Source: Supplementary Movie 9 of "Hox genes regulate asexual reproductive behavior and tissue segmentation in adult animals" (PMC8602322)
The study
The authors use RNAi feeding to silence Hox genes one at a time or together in adult asexual Schmidtea mediterranea. These worms reproduce by transverse fission: the posterior end is anchored to a substrate and a posterior piece is torn off and regenerates. The authors test what the genes do in body segmentation and in fission behaviour.

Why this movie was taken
Webcam time-lapses with one image every 5 min recorded whole fission attempts but were too slow to show body movements within one. This is a faster, closer view of one live worm after it has begun a fission attempt. The worm was given 17 RNAi feedings against hox3a and hox3b together. It was filmed on a Leica M205 microscope; there is no fluorescent marker, and the worm appears pale brown on a dark background. Single panel, no control alongside. Images were acquired at 10 frames per second and the movie is played at 5X speed; it is not stated whether every acquired frame is kept. No clock or scale bar is printed.

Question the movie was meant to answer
What movements or shape changes, if any, does the body make during a fission attempt, where along the body, and in what direction?

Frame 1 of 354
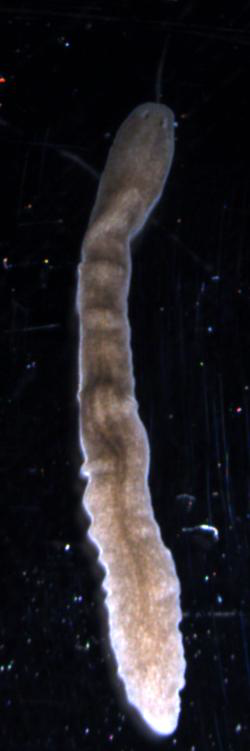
This is an asexual planarian, an unsegmented flatworm with no rigid skeleton. Its body wall carries circular, diagonal and longitudinal muscle, with dorsoventral fibres crossing the interior, all acting against soft, nearly incompressible tissue: circular contraction narrows and lengthens the worm, longitudinal contraction shortens and thickens it. Ventral cilia normally drive smooth gliding, whereas fission needs muscle force and adhesion, because the tail must hold the substrate, through mucus and marginal adhesive glands, while the front pulls against it. Planarian muscle also expresses many patterning genes. Here hox3a and hox3b have been silenced together, and the movie asks how the body moves during an attempt; without a control it cannot show what the knockdown changed.

The worm appears to be partly drawn out already. Behind the head with its paired eyespots, the anterior trunk is narrow and crossed by alternating light and dark transverse bands, probably local contractions or folds of the body wall. The posterior half is broader, with scalloped margins, which suggests shortened longitudinal muscle or an edge gripping the substrate. No waist or tear is visible. A single frame cannot show whether the bands travel, or whether the tail is truly fixed; the coming frames can test both.

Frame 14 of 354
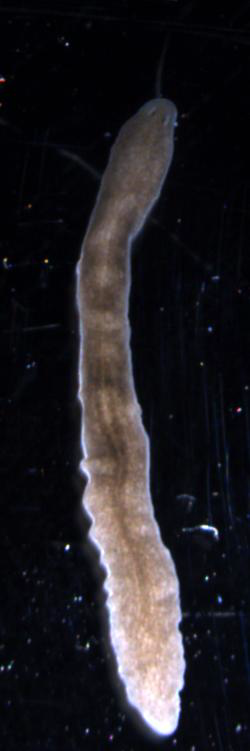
The worm is stretching its neck while the trunk behind it shortens. The head tip moves forward by about 1% of body length and becomes more tapered, while tissue just behind the neck slides tailward by a similar distance. The neck therefore lengthens from both ends, narrows by roughly 6%, and its oblique crease opens out. Circular muscle squeezing the neck as longitudinal fibres there relax would do this.

The anterior trunk does not narrow. Its front part shortens by several per cent and holds or slightly gains width, while the transverse bands soften, the foremost most clearly, and shift a little tailward with the tissue. They are therefore not being pulled flat by the head; they fade as this part of the trunk becomes shorter and fuller, which fits longitudinal muscle tightening there. This could be the start of a contraction passing from the neck into the trunk, but so short a stretch cannot settle it.

The tail tip keeps its place, which is consistent with anchorage, though a resting tail would look the same. The bulge at the trunk–posterior junction shrinks a little, and no waist forms.

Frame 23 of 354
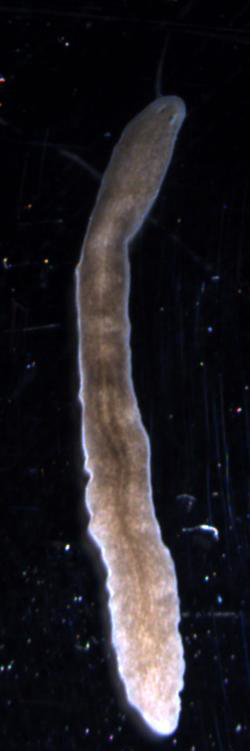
The worm is passing a slow broadening tailward along its anterior trunk while it turns its head. The widest part of the trunk, previously just behind the neck, moves back to the middle of the anterior trunk, and tissue around it slides tailward by up to about 1% of body length. The bands in the front half of the trunk fade as it passes, and a pale midline streak shows through. A region that becomes shorter and wider is what longitudinal contraction should produce in soft, nearly incompressible tissue, so this looks like the first sign of a peristaltic wave, although the widening is only about 5–8%.

The head swings gradually to one side and its tip tapers, with little forward gain. Longitudinal muscle on the inner side of the bend is probably shortening, so this looks more like turning or searching than a pull.

The bulge at the trunk–posterior junction flattens in place, and the band beside it fades. The tail tip holds position, which modestly supports anchorage, and no waist is forming.

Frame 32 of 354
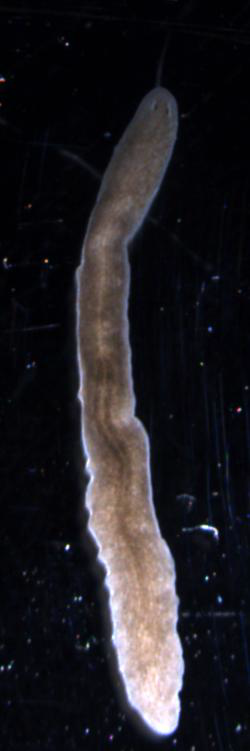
The worm reaches forward with its head as the slow trunk contraction arrives at the rear of the anterior trunk. The broadened stretch now lies just ahead of the trunk–posterior junction, and the bands in front of it are almost gone, so the broadening has moved tailward for three intervals. Trunk tissue has slid tailward while tissue at the front of the junction starts to move headward, so the region between them is shortening, probably by longitudinal muscle.

At the junction, one margin indents just ahead of a re-forming bulge. The fold returns as the shortening reaches it, so it may form because trunk tissue is being packed against the broader posterior, with local muscle bending the body to one side. It also returns during a head extension, so passive stretching cannot explain it. The indentation is one-sided, not a waist encircling the body.

The neck bend opens and the head tip advances by a little over 1% of body length, so the last swing was a brief turn. The tail tip holds its place, and no tear is visible.

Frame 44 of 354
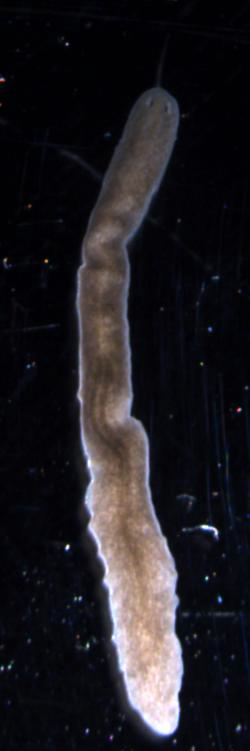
The worm's trunk is recovering from the contraction that has just passed along it. The anterior trunk narrows, its tissue slides back headward, and the light and dark bands return at nearly their earlier levels, clearest toward the neck. The trunk does not shorten measurably as the bands sharpen, so they are not simply buckles raised by longitudinal muscle. They more likely mark local tightening of circular or dorsoventral fibres, or slack wall folding once the tissue that filled it out has moved away.

The neck crease folds again as trunk tissue returns toward a nearly stationary head, which shortens the neck slightly. The reach forward has stopped: the head tip stays almost in place and becomes blunter.

At the trunk–posterior junction, the one-sided fold deepens slightly and persists, with the pale body wall just ahead of it becoming more distinct. It does not relax with the trunk, so it behaves as a partly independent bend. The tail tip barely moves, and the junction has not narrowed into a waist.

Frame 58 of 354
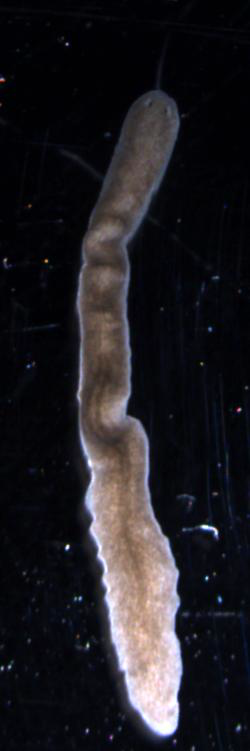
The worm settles its anterior trunk into a narrow, folded state. The trunk narrows a little further and its light and dark bands grow more distinct, yet tissue landmarks within it keep nearly the same spacing. Sharper folds without shortening again fit local circular or dorsoventral tightening, or folding of slack wall, better than longitudinal contraction. The neck crease deepens over the same period, and the head tip draws back only slightly.

At the trunk–posterior junction, the one-sided indentation sharpens and the dark band beside it reaches farther across the body. Tissue just behind the junction moves slightly headward, so here local shortening on the notched side is plausible. The junction is now more strongly kinked, but it is still not a waist.

The earlier broadening has left the trunk, and no second one follows it in this interval. The tail tip stays almost fixed. That remains consistent with anchorage, but the head shows no forward pull that would test the grip.

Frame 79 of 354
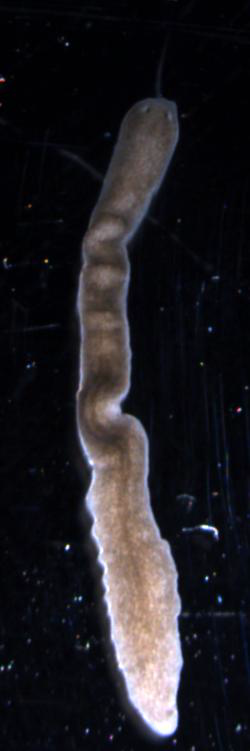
The worm is now shortening its head, which draws slowly back by about 1% of body length. The head broadens as it shortens, first near the tip and then farther back, as expected from longitudinal muscle contracting in soft, nearly incompressible tissue. The neck crease stays at its level, and the trunk behind keeps its width and length, so this contraction is so far confined to the head.

Farther back, the trunk bands gain contrast in place, and the one-sided notch at the trunk–posterior junction cuts deeper as the pale wall ahead of it is pressed into a tighter kink. Tissue just behind the notch edges headward, so the junction is buckling under local shortening rather than being drawn thin, and the worm is not visibly pulling against its tail here.

The tail tip stays put, but the bumps on one posterior margin flatten while scallops remain on the other. Marginal muscle or grip is probably adjusting locally, although tail anchorage remains plausible. No tear is visible.

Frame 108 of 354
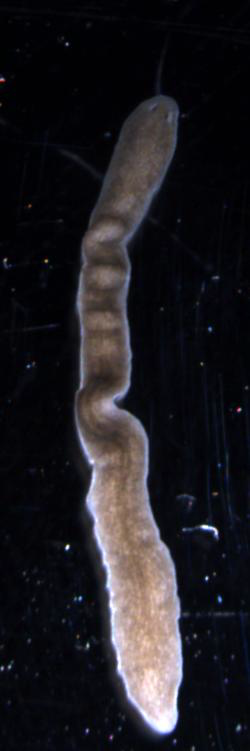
The worm sends a second contraction backward through its head, but this one fades at the neck. The head tip draws back for most of the interval while the broadest part of the head shifts from near the eyespots toward the neck; the widening falls from about 9% in the head to 2–3% just ahead of the neck crease, and the trunk stays narrow and banded. A contraction wave can therefore start at the front and die out before it enters the trunk.

Late in the interval the head tip narrows, tilts to one side and edges forward again. Circular fibres are probably squeezing the front of the head while longitudinal fibres on one side bend it.

At the trunk–posterior junction, the notch slowly closes and its pale wall is tucked further into the fold. The body just behind it presses slightly forward, as expected if longitudinal shortening is compressing a kink rather than stretching a waist.

In the tail, an angular bump on one margin smooths early and the opposite scallops soften somewhat later, while the tip stays in place. Scalloping more likely reflects marginal muscle tone than the grip itself, though the grip remains untested.

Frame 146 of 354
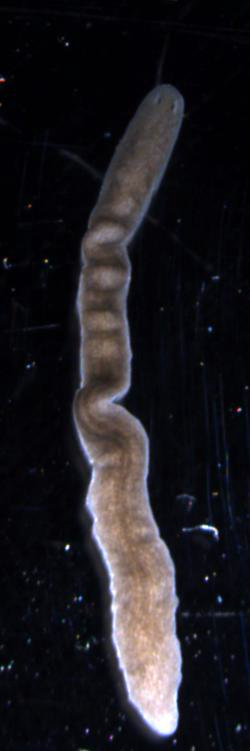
The worm is lengthening its head while the trunk behind stays narrow and folded. The head pushes forward steadily by nearly 2% of body length, then stops near the end of the interval, and it narrows as it lengthens. That is how a soft, nearly incompressible body should respond to circular, and perhaps dorsoventral, muscle squeezing it while longitudinal fibres relax, so the brief reach seen earlier has become sustained extension.

The neck crease stays at its level and the trunk bands remain sharp, with no measurable change in trunk width or in the spacing of its landmarks. The head is therefore lengthening from the crease forward without pulling on the trunk, unlike the early reach that opened the neck. No broadening enters the trunk here, so the last head contraction really did end at the neck.

The notch at the trunk–posterior junction stays tightly folded without thinning into a waist. In the tail, small bumps sharpen again on one margin while the tip stays put, so marginal muscle is still active, but little pull reaches the tail to test its anchorage.

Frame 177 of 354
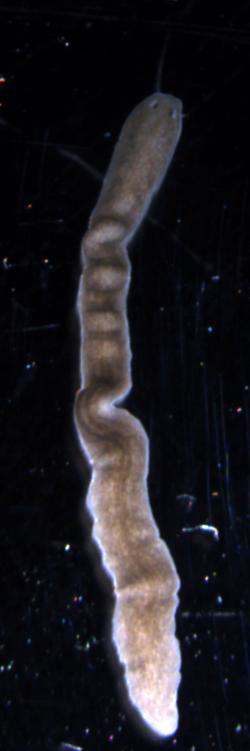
The worm has started a new contraction inside its posterior half, where no clear transverse fold stood before. A faint dark band appears across the body wall, then sharpens into a crease spanning nearly the full width, with both margins kinking beside it. Tissue just ahead presses slightly backward while tissue behind it is drawn slightly forward, so the two sides converge and this short stretch loses about a tenth of its length. Longitudinal fibres are probably shortening it and buckling the wall; local dorsoventral or circular contraction could also deepen the crease, but the body is not thinning into a waist, and the tail tip stays put.

Over much the same period the head gives back its extension, drawing back gradually, broadening and blunting from the tip backward as longitudinal fibres there probably shorten again. The neck crease, trunk bands and junction notch between barely change, so the head and posterior contract without a visible wave linking them. Folding is not confined to the earlier creases, although whether this new site marks a future fission plane cannot be told.

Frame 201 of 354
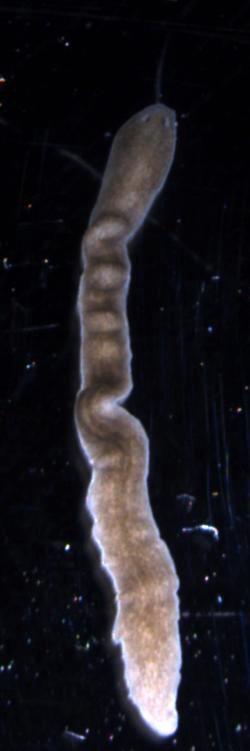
The worm is running another contraction backward through its head while it relaxes the posterior crease. The head tip retreats by about 2% of body length, and the broadest part of the head moves from just behind the eyespots to mid-head, with a pale patch of body wall shifting tailward along with it. Longitudinal muscle is probably shortening progressively farther back, as in the contraction that earlier died at the neck. Tissue at the front of the trunk is drawn very slightly headward, while the neck crease, trunk bands and junction notch barely change, so the trunk is not yet involved.

In the posterior half, the dark fold fades gradually in place and the kinks in the margins beside it soften. Longitudinal fibres there have probably let go, which suggests a brief contraction and gives no sign that this site is becoming a fission plane.

Just behind the fading crease, one margin changes from a rounded bulge into a sharp, backward-pointing corner, most clearly late in the interval, while the opposite margin smooths. Marginal muscle may be drawing the edge inward, or a small patch of edge may be sticking. The tail tip holds its place.

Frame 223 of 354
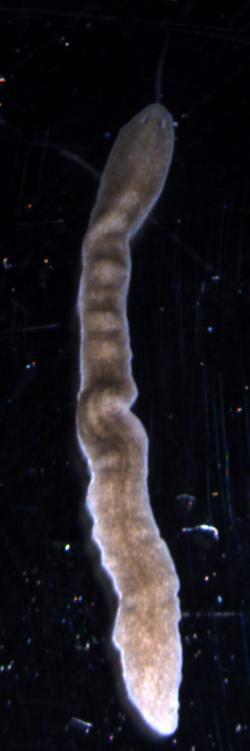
The worm's head contraction has now reached the neck. The front of the head narrows again while the neck broadens by about 11–13%, and the head tip stays drawn back, so the broad region has moved tailward through the tissue rather than being carried by the head. The front of the trunk is pulled headward by about half a per cent of body length and the neck shortens, which fits longitudinal contraction at the neck. The crease opens and the margin bulge beside it flattens because this stretch is filling out, not because the front of the worm is simply relaxing. The earlier head contraction faded at this point; this one is much stronger.

The foremost trunk band moves slightly forward with its tissue while the bands behind it stay near their levels and stay sharp. At the trunk–posterior junction, the notch becomes shallower, most clearly late in the interval, and its pale inner wall dulls. Muscle there may be relaxing, or the headward pull on the trunk may be unbending the kink; no waist appears.

In the tail, the sharp marginal corner rounds off while the tip holds, which favours a passing marginal contraction or brief sticking.

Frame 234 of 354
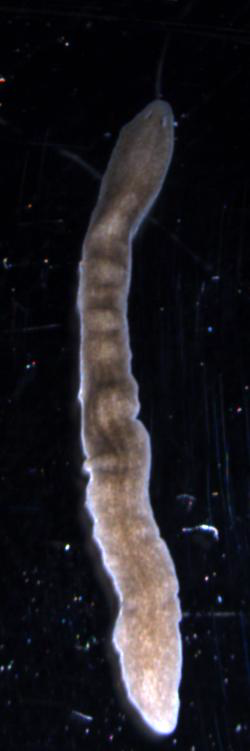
The worm straightens its trunk–posterior junction as the contraction leaves the neck. The notch becomes shallower in a gradual, continuous way, the opposite margin loses its outward bow, and tissue behind the junction is pushed slightly tailward. Longitudinal fibres on the notched side are probably letting go, so the bent stretch unfolds into length, perhaps helped by the headward pull that the neck contraction had put on the trunk.

The neck narrows again and its crease is almost open. Tissue at the front of the trunk, pulled headward before, now starts back tailward, and the bands nearest the neck soften, as expected if the broadening is about to enter the trunk; the trunk itself has hardly widened yet. The head tip edges forward.

The unfolding is not uniform. Just behind the junction, on the margin opposite the notch, the body edge pinches into a small, sharp projection about midway through the interval, while the transverse fold beside it becomes more distinct. A similar projection stood there in the first frame, so it may recur whenever the junction opens. Marginal muscle or a patch of sticking edge could produce it. The tail tip stays put, and no waist forms.

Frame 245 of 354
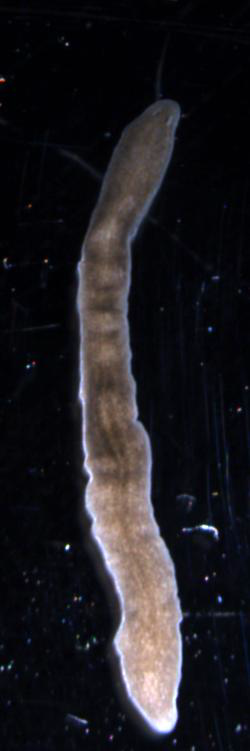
The worm's contraction is entering the front of its anterior trunk. Tissue behind the neck slides tailward, this part of the trunk begins to widen, and its bands lose contrast rapidly, those nearest the neck most, while the neck itself narrows. The bands do not march along the body; they are erased in place as the broader, shorter state arrives, so watching the bands alone would miss the movement.

At the trunk–posterior junction, the small marginal projection flattens gradually toward the edge and the pale ridge crossing the body beside it dims, leaving a shallow indentation and a softer dark band. Its retraction in place favours a short-lived contraction or a fold left over from shortening; if that edge was sticking, the hold was brief. The opposite notch keeps opening, and oblique dark streaks within the junction come to lie closer to the body axis. These are probably gut or pharynx-region structures straightening as the kinked wall unbends.

The head tip leans slightly toward the notched side but gains little length, so there is no strong forward pull. The tail tip stays put, and the junction smooths without thinning into a waist.

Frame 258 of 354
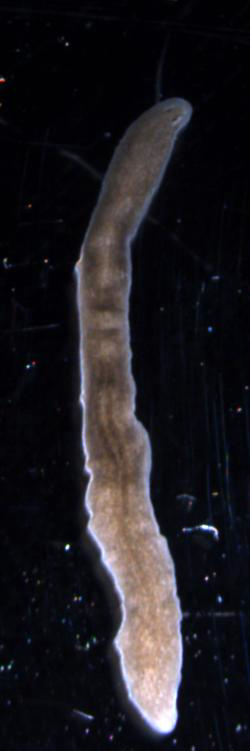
The worm is now contracting the front of its anterior trunk, and its head turns again. Just behind the neck the trunk widens by about 8–10%, its tissue slides tailward by nearly 1% of body length, and the bands there almost disappear, exposing a pale midline streak. The bands in the middle of the trunk keep their contrast. The smoothing therefore proceeds from the neck backward, with the front already fuller and the middle still folded, as in a slow tailward wave of longitudinal shortening.

The head tip curls steadily toward the notched side, exposing an eyespot, with little forward gain. Longitudinal fibres on the inner side of the bend are probably shortening, so this looks more like steering or searching than a pull on the tail.

At the junction, the transverse band across the body fades and the notch smooths into a shallower step, with lengthwise dark streaks, probably gut or pharynx-region structures, running more continuously through it. The opposite margin keeps its small indentation, so that edge has not fully let go; residual muscle tone or local sticking could explain this. The tail tip holds, and there is no waist.

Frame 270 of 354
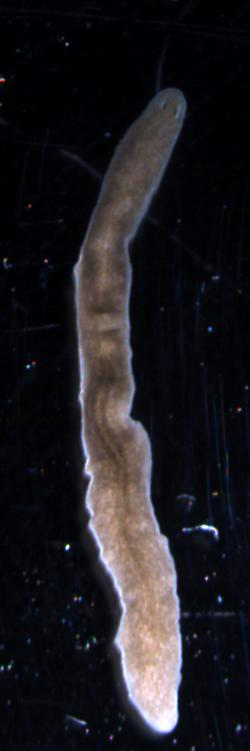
The worm reaches forward with its head while the trunk contraction moves back into mid-trunk. The broadest, smoothest stretch shifts tailward, the trunk there is shorter than before the wave arrived, and the bands fade in front while those in the middle remain. At the same time the neck lengthens by over a tenth, because the head goes forward as trunk tissue is drawn back. Head extension and trunk shortening are thus opposite phases of one sequence along the body: circular squeezing in front, longitudinal shortening behind.

The head uncurls steadily until both eyespots show, and its tip advances by about 1.5% of body length, so the turn was again brief.

The trunk–posterior junction tightens again, ending its relaxation. The one-sided notch deepens near its earlier level, the margin behind it rises into a shoulder, and the lengthwise dark streaks bow with it, so the kink involves internal tissue as well as the body's edge. As in the first refolding, the kink starts as the trunk contraction approaches and the head extends, when a simple pull should straighten it. The tail tip holds, and no encircling waist forms.

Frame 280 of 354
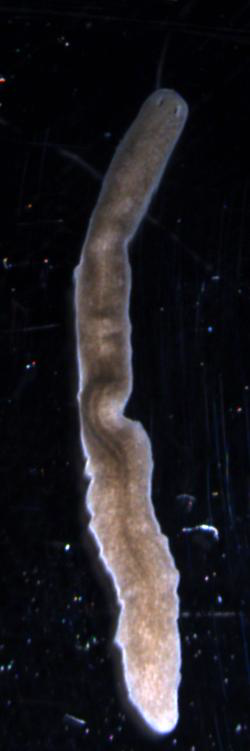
The worm carries its contraction through the middle of the anterior trunk and keeps folding the junction behind it. The broadest part of the trunk moves farther tailward, about 12% wider than usual, and the mid-trunk bands now fade in turn, while the dark band just ahead of the junction sharpens. Trunk tissue slides tailward as tissue at the front of the junction moves headward, so the stretch between them is being shortened, probably by longitudinal muscle.

At the trunk–posterior junction, the notch cuts inward gradually at almost the same level, the pale wall ahead of it swells and sharpens, and the dark streaks beneath bow more strongly around it. Crowding of trunk tissue against the broader posterior probably helps to raise this fold. The opposite margin hardly bows outward, so the body becomes narrower across the notch rather than simply bending; local circular or dorsoventral fibres may be helping. The narrowing remains one-sided and compressed, unlike an encircling waist drawn thin by a pull.

The head tip stops advancing and broadens slightly. The tail tip holds.

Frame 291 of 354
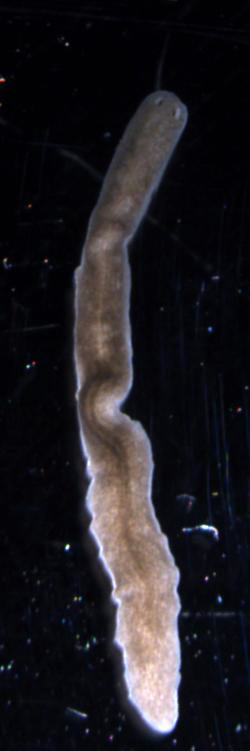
The worm's trunk contraction reaches the rear of the anterior trunk, just ahead of the kinked junction. The broadest stretch, 9–14% wider than usual, has moved there from the neck over the last several intervals, the mid-trunk bands have nearly vanished behind it, and a pale midline streak shows through almost continuously. At the front the neck crease darkens again and the head tip draws back slightly, so tissue that the contraction has left is narrowing and folding once more.

At the junction the notch cuts in a little further and its pale wall curls more tightly. Tissue behind the junction is now drawn headward, which is the direction a shortening trunk would pull, but the movement is under 1% of body length and nothing thins.

In the posterior half, on the margin opposite the notch, a low bump gradually buckles into a sharp little tuck, and a short pale ridge running inward from it becomes more distinct. Longitudinal fibres near that edge are probably folding the wall locally, although a patch of edge sticking while its neighbours shift could look similar. The tail tip holds, and no encircling waist forms.

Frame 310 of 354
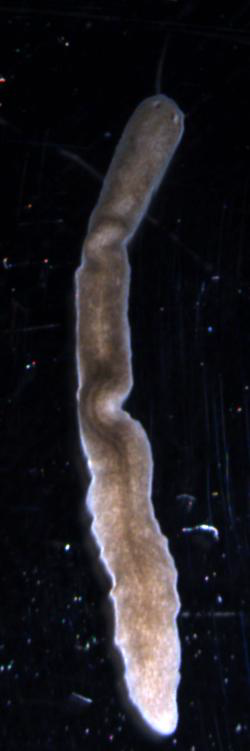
The worm's trunk contraction dies away at the rear of the trunk, and the front of the worm folds again behind it. The trunk just ahead of the junction loses its last bands and then begins to narrow, while no comparable broadening appears in the posterior half. Near the neck the crease sharpens nearly in place and the first faint trunk bands return as the head tip retreats slightly. The wave therefore runs from head to junction and is not seen to continue into the part that the worm must hold still.

The junction notch stays folded, but the shoulder behind it rounds off, so its tightening has levelled out.

In the posterior half, the tuck opens into a small tooth that persists, while the pale ridge running inward from it fades; fibres inward of the edge have probably let go before the edge itself. The opposite margin pushes out into a blunt corner slightly farther back, then softens a little. Marginal tone may be shifting from one side to the other, or a patch of edge may be sticking briefly; a single exchange cannot show that the sides are coordinated. The tail tip holds, and no encircling waist forms.

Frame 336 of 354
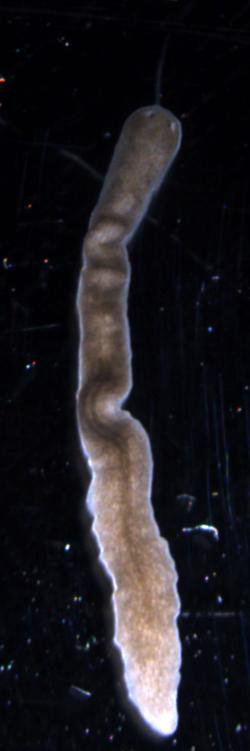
The worm's trunk refolds from the neck backward as it recovers, while its head starts another shortening. The trunk narrows, and a new pale transverse ridge flanked by dark bands rises just behind the neck crease, faint at first, clear by mid-interval; bands farther back return more weakly. Trunk tissue slides back headward without getting measurably shorter, so this refolding fits recovery into the narrow state, by circular or dorsoventral tone or by slack wall creasing, better than a new longitudinal contraction of the trunk. The ridges form in place, but the order in which they return again runs from front to rear.

The head tip draws back by nearly 2% of body length and becomes broader and blunter, as in the earlier head contractions, so longitudinal muscle in the head is probably shortening.

The junction notch stays folded with little change. On the tail margin opposite the notch, a small tooth flattens late, while a corner behind it sharpens early and then persists, consistent with shifting marginal tone or brief sticking. The tail tip holds as the head retreats, and no waist or tear appears.

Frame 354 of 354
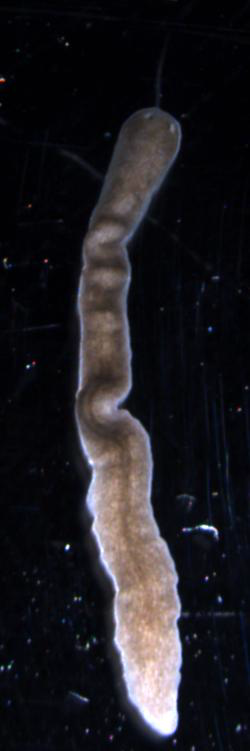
The worm ends the movie with its trunk narrow and folded and its head in the middle of another contraction. The head tip retreats only a little, but the broadening has spread from the front of the head toward the neck, and it has not reached the trunk. The neck crease and the ridge behind it persist at their levels.

At the trunk–posterior junction, the notch cuts in slightly and the opposite margin now bows outward, which fits buckling as longitudinal fibres shorten on one side more than circular fibres squeezing a waist. In the tail, a short pale ridge gradually becomes clearer inward from a marginal indentation, probably another small local contraction. The tail tip holds.

Over the recording, head contractions repeatedly start near the tip and move tailward. Two broadenings pass along the anterior trunk, the first faint and the second strong, and one head contraction between them fades at the neck. The folds themselves mostly stay in place, vanishing as a wave arrives and returning after it. No sustained pull, waist or tear appears, so the attempt remains unfinished and anchorage is only weakly tested. Without a control, none of this can be assigned to the hox3a/hox3b knockdown.

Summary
Planarian muscle works against soft, nearly incompressible tissue: circular fibres narrow and lengthen the worm, and longitudinal fibres shorten and widen it. Fission needs the tail to hold while the front pulls. If every acquired frame was kept, the movie spans about 35 s; if frames were dropped, it spans longer.

The worm shows slow peristalsis. Head contractions begin near the tip and move tailward. One is leaving the neck as the movie starts and crosses the anterior trunk faintly by frame 32; one fades at the neck near frame 100; a strong one starts after the head extension of frame 139, is mid-head by 195, at the neck by 220, and crosses the trunk over 260–294; a last is in the head at the end. The strong wave widens the body by about 8–14% as it passes, and the trunk shortens by roughly 15%.

The head reaches farthest near frames 37, 139 and 275, but head-to-tail distance changes by only about 4%, and the tail tip stays in place. The trunk–posterior junction folds from frame 32, stays kinked through 201, opens over 223–258 and refolds from 270. A posterior crease forms by 177 and fades by 201. No encircling waist or tear forms, so the attempt is unfinished.

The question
Largely answered for this worm. The body makes peristaltic movements in the head, neck and anterior trunk, and the waves run from head toward tail. Frames 195, 220, 262, 280 and 294 show the broad region moving from mid-head to just ahead of the junction. Trunk tissue itself only slides back and forth by about 2% of body length. The transverse folds hide the wave, because they fade and return nearly in place; it is the order of their fading that moves tailward. No comparable broadening was seen to continue behind the junction, where creases and marginal changes are local.

The fixed tail tip fits anchorage but was never tested by an obvious strong pull. A companion film of a worm given hox3b RNAi also shows tailward head waves, with head excursions near 20% of body length. Both are single knockdown worms and no unaltered worm was filmed this way, so the movies cannot say whether these movements are normal or changed by RNAi.

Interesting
First, the trunk waves are about 250–265 frames apart, roughly twice the 100–135 frames between head reaches, and one head contraction dies at the neck. The neck may pass only some head waves to the trunk. Confidence is low, with two trunk waves. If no frames were dropped, the head cycle takes 10 s or more, against about 4 s for locomotor peristalsis in this species (PMC6894859), so this may be a distinct, slower pattern. Longer timed recordings with muscle calcium imaging would test it.

Second, trunk folds vanish when the trunk is short and wide and return when it narrows. They are therefore unlikely to be simple buckles from longitudinal shortening, and may be circular or dorsoventral tightening, or slack wall. I am fairly sure of the pairing and unsure of the cause. Side-view imaging and worms with reduced circular or longitudinal fibres would separate these.

Third, the junction kinks twice on the same side, each time as a trunk wave approaches. It may be a preferred contraction site, or a mechanical stop where the narrow trunk meets the held posterior. Mapping kinks against pharynx position and later tear sites in many worms would help to decide.

